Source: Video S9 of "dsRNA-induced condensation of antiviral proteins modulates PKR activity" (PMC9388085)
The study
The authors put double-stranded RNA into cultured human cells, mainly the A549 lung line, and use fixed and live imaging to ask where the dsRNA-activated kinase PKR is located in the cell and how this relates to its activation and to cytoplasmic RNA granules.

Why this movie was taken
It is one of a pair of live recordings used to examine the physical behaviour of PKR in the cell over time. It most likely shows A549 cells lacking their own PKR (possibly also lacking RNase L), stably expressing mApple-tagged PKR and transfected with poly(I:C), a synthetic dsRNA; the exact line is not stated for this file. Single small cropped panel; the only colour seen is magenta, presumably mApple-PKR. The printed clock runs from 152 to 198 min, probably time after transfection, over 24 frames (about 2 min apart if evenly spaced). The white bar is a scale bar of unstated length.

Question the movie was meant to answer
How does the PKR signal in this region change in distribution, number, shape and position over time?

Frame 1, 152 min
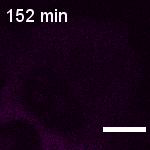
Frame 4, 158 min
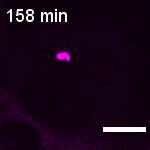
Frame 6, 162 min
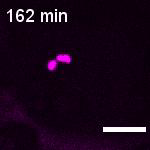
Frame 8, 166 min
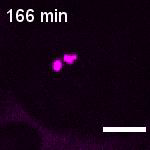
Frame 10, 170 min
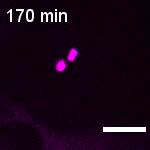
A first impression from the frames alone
One or two dsRNA sites appear to use up most of the cell's free PKR in about 15 minutes. Frames: dispersed cytoplasmic PKR holds until 154 min, falls as the first body appears at 156, and is down to about a seventh of its starting displayed level by 170, as cluster growth levels off. The neighbour does not dim, so bleaching or a general focus loss does not explain it. The pool does not visibly refill by 198. Inference: the scaffold has enough binding capacity to act as a sink for the sensor, which could buffer kinase activity or leave the cell blind to dsRNA arriving elsewhere. Weak points: the bodies are saturated, the dispersed signal is close to the compression floor, and only one plane is seen.

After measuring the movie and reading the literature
RNA clusters can drain a cell's free PKR
In 2 of the 6 movie cells that could be measured, and within about 15 minutes in only one of them, most of the freely floating sensor protein PKR vanished from the cytoplasm as bright PKR clusters grew, most likely because the clusters took it up.

The claim needs tests these files cannot give: unsaturated volumes to balance PKR lost against PKR gained, cells of graded PKR and dsRNA level, a second dsRNA dose, and a readout of kinase activity. The balance I could run does not close. What follows is therefore a real fall in free PKR with an inferred cause.

PKR senses double-stranded RNA and shuts down protein synthesis. In the main movie, displayed cytoplasmic PKR above background is 8.4-9.0 before any focus, 7.0 in the first frame with one, 4.3 four minutes later, 2.1 at 170 min and 1.4 at the end. Foci grow and level off over the same minutes; the adjoining cell and the background do not fall.

How general is it? Among six cells with foci in movies whose diffuse PKR can be measured, 2 lost most of it (main, sm08 centre), 1 lost about a fifth (sm06), and 3 lost little or are confounded (sm08 edge, both in sm01). Only the main cell did so within 15 minutes; sm08 took over an hour and many foci. Fig. 5B shows the fall in another cell, whereas 5C and 4H show foci with plenty of diffuse PKR left.

Transfer onto foci is the best explanation, about 75%. In sm06 PKR stays down while diffuse GFP-G3BP1 returns to its starting level, so thinning, focus and bleaching fail there. Against it: displayed gain is 82% of loss early in the main movie but 47-58% later, body signal then declines without refill, and in sm06 the visible focus accounts for under a fifth of the loss. Clipping and out-of-plane foci could explain this; so could some degradation. sm08 also drifted down about 10% before its first focus.

Buffering and blindness to later dsRNA are untested. New foci formed in partly depleted cells, and stress granules followed foci in sm06 and Fig. 5B, so losing free PKR does not prevent activation.

The paper uses this movie only for fusion and fission; its figures show depletion without comment, and its Discussion raises a sink. Zappa et al. already called clusters enzyme sinks, with 5.06% of PKR inside. Only the extent and time course are left as new, in few tagged cells. The SI Appendix was unavailable.

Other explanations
1) Bleaching: neighbour in the same field does not dim. About 2% as main cause.
2) Focus change or thinning of this one cell: no second channel in the main movie, so not excluded there; bodies stay sharp and the fall tracks body growth. GFP control argues against it in sm06 and Fig. 5B, which are other cells. About 8%.
3) PKR degradation, unmasked or triggered by dsRNA: predicts lost signal exceeding gained signal, which is what the displayed balance shows (47-58% late in main, under a fifth in sm06), though clipping predicts the same. Half-loss in about 6 min is fast for degradation. About 8%, and a contribution is not excluded.
4) Compression and display: blocks near bodies distort the last 1-2 grey levels, but the fall is seen near and far from the bodies. About 4% as main cause; it does affect the residue.
5) Remaining 3%: other, such as dispersal into sub-resolution or out-of-plane assemblies.
Low expression is not a rival but a probable reason for the near-complete fall: this cell is dimmer than its neighbour. Not tested across cells.

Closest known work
Nearest: PMC9086502 (Zappa et al., JCB 2022; passages opened; figures not viewed). Same: mRuby-PKR clusters form after poly(I:C), contain an immobile pool, and are called 'enzyme sinks' and 'molecular sinks ... sequestering active PKR dimers from the bulk cytosol'. Different: they give 5.06% +/- 0.2 of PKR in clusters (ratio of mean intensities, H4 cells, about 15 clusters per cell) and test eIF2alpha with a clustering mutant. What is left as new: only the extent and time course, a fall of about 75-85% of displayed free PKR, in 2 of 6 measured cells here.
PMC9388085 (source; opened): sink and excess-site ideas in Discussion; depletion visible, unreported in main text.
PMC11234502 (review 2024; passages opened): says sequestration requires a significant percentage of a protein to be in the granule and doubts it for stress granules; treats dRIFs as linked to activation; no dRIF depletion measurement in the passages returned.
PMC11978871 (search result only, not opened).
Six searches showed no title or opening that reports near-complete loss of free PKR to foci.

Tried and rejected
Exact mass balance: not closable; displayed gain is 47-82% of loss in main and under a fifth in sm06 (arithmetic on). Near-versus-far gradient around the body: small early difference, within compression blocks. Nuclear retention of PKR (5.2 to 3.9 by 170 min while cytoplasm goes 10.2 to 1.4): not claimed, nuclear pixels sit in persistent compression blocks. sm01: upper cell mApple 37 to 28.5 but green falls too (27 to 16); lower cell 21-22 to 19-20; confounded. sm08 after about 145 min: cell mask collapses, not used as numbers; its edge cell falls to about 22 late, but it is cut by the frame. sm07: diffuse PKR not displayed. Blindness to new dsRNA in the main movie: not testable, later pieces look like fragments of existing bodies.

